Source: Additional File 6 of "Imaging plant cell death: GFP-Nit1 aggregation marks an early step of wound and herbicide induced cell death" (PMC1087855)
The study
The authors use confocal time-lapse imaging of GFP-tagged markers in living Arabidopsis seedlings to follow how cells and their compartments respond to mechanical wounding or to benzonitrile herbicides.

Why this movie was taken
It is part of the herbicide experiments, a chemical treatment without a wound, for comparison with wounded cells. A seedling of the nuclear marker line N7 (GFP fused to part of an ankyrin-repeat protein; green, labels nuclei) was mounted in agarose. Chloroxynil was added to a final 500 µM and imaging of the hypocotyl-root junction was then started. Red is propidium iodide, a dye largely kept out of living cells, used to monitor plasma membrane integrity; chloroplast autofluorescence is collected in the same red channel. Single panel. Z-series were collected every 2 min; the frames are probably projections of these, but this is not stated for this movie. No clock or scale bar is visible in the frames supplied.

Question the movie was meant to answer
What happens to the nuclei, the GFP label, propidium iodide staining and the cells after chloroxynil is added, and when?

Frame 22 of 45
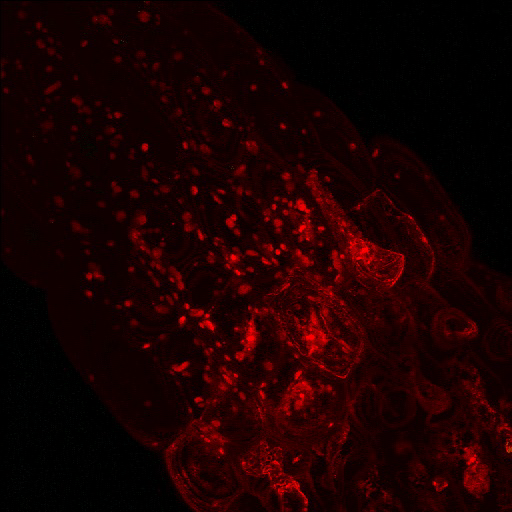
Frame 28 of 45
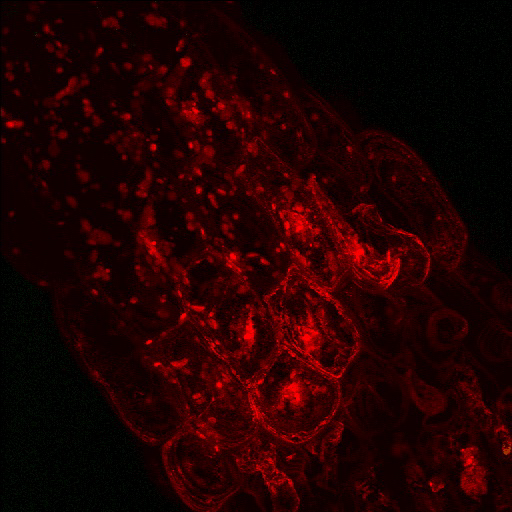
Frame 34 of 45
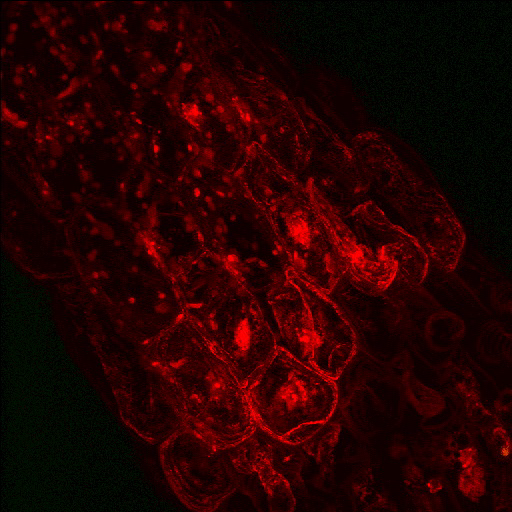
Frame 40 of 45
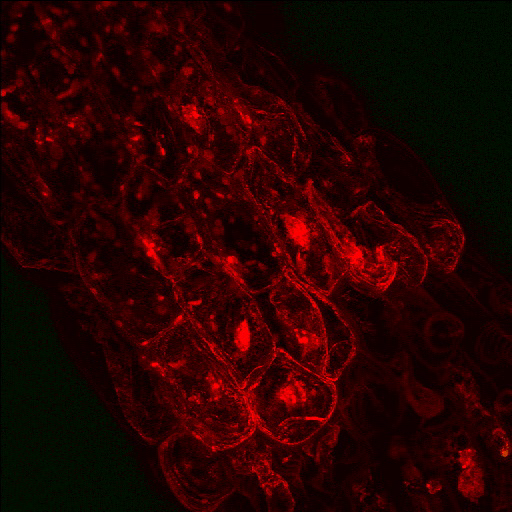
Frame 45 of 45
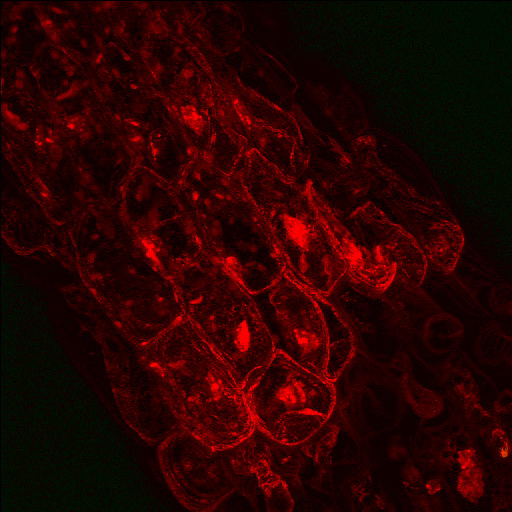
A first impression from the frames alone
Red-stained bodies reappear where N7 nuclei vanished. Seen: each of these cells ends with a bright body or clump near where an N7 nucleus stood, allowing for tissue shift. One becomes a compact spindle with the orientation of the former nucleus. Known: propidium iodide binds nucleic acid after membrane breach. Inference: nuclei probably survive as bodies for the hour after the GFP is lost, so loss of N7 is not loss of the nucleus. Chloroplasts packed around a nucleus could give the same position.

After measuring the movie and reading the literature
Dying nuclei take up red dye later
After a herbicide drains the green label from plant nuclei, red bodies appear where four of four named nuclei stood, about 22-38 minutes later; in two they are very likely the nuclei taking up a death dye, as the source paper already reports.

No DNA marker or spectral separation exists for this file, so that the red bodies are nuclei is inferred. What can be measured supports it, and the source paper already says so.

In four of four named cells, green falls to half by frames 5-7 and red at the same place reaches half its plateau at frames 17-25, a lag of 22-38 min if frames are 2 min apart. At frame 12 the nuclear areas hold only scattered grains, most likely chloroplasts. Red then rises as granular clumps and, in two cells, becomes a solid body by frames 34-45.

Because tissue slides downwards, I took the shift from three cells and tested it in the fourth. At frame 42 red lies at the 96-99th percentile of possible positions in four of four; at frame 12 it does not in any. At frame 28 the spindle cell fails this test (73rd percentile). These four were picked for having bodies, so I also tested the other nine nuclei. Together they show a peak at nearly the same shift, but singly only two of nine reach the 95th percentile. I therefore make no claim for each of those nine. An already-stained region at the right does not brighten while the bodies do.

Shape divides the four. The spindle body keeps its nucleus's length and axis but is narrower; the asterisk body matches in length and width and, within about 10 degrees, orientation. The folded and rounded cells end as less regular clumps, and chloroplasts, which share the channel, may explain more of them.

File 4 repeats the order in one nucleus: GFP falls, then red fills it at frame 19, brightest in a nucleolus-like spot, while four of four GFP-bright objects keep low mean red. Its last frames are repeats and add nothing. File 7 has no separate red signal.

The paper states that N7 leaves before propidium iodide stains nuclei. Fig. 7A is this field, with an asterisk on the same nucleus before and after; Figs 3A, 4C and 10F give the wound equivalent. That the dye lights nuclei of membrane-damaged plant cells is standard (PMC4802709), and perinuclear chloroplasts in dying plant cells are known (PMC3466136).

What remains is one narrower nucleus of two measurable, against a legend that says shape stayed constant. It compares edges of two dyes and the other nucleus does not narrow. The cause, membrane failure, and the stained material are untested here. The observation is real and its inference well supported, but it is not new.

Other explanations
1. Chloroplasts packed round the nucleus, in the same red channel (Methods). For: grains surround nuclei from frame 1 and clump at frames 17-26. Against: at frames 34-45 the spindle and asterisk bodies are solid (solidity 0.92-0.95), and best local red at frame 42 is about 5-7 times that at frame 12 (168 vs 35, 197 vs 28). Likelihood as sole cause 0.1 in those two cells, 0.3 in the other two; as a contributor before frame 28, 0.8. Untested: spectra.
2. Dye in condensed cytoplasm of shrunken cells. For: cells shrink and fold in the same frames. Against: the spindle body lies within a larger, dimmer protoplast and keeps the nuclear axis. Likelihood 0.1, higher in the folded cell.
3. Drift, focus or gain. For: tissue moves about 16 px and the red of the right-hand region rose in frames 1-12. Against: the held-out offset test passes in 4 of 4 at frame 42, and the right-hand region falls from 36 to 31 while the bodies brighten. Likelihood under 0.05.

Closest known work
PMC1087855 (source, opened): nearest; same movie, same sequence, same conclusion. Left over: only the measured lags, the granular stage and the spindle-cell width.
PMC4802709 (opened, passages): propidium iodide stains nuclei of rice cells with damaged membranes; same dye logic, different plant and cause; no prior loss of a nuclear GFP in the passages read.
PMC3466136 (opened, passages): lace plant developmental death with chloroplast rings round the nucleus, later nuclear shrinkage and membrane collapse; slower, no herbicide or N7.
PMC10632781 (search opening only, not opened): chloroplast clustering round nuclei under stress called well known.
PMC12781915 (search opening only, not opened): a nuclear dye for living plant cells.

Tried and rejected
Uncorrected frame-1 outlines missed the late bodies because tissue moves down. Whole-frame phase correlation was unstable near frames 13-21 and was not used. A random-shift test was cut off in output and is not relied on. The first common-offset test of the other nine nuclei failed at image edges and was rerun. Hand-placed points in File 4 missed the stained nucleus; segmentation replaced them. My first draft said the bodies were 3-4 times brighter than at frame 12; the values in a check give about 5-7 times, corrected here. It also gave a delay of 20-50 min, replaced by the measured 22-38.

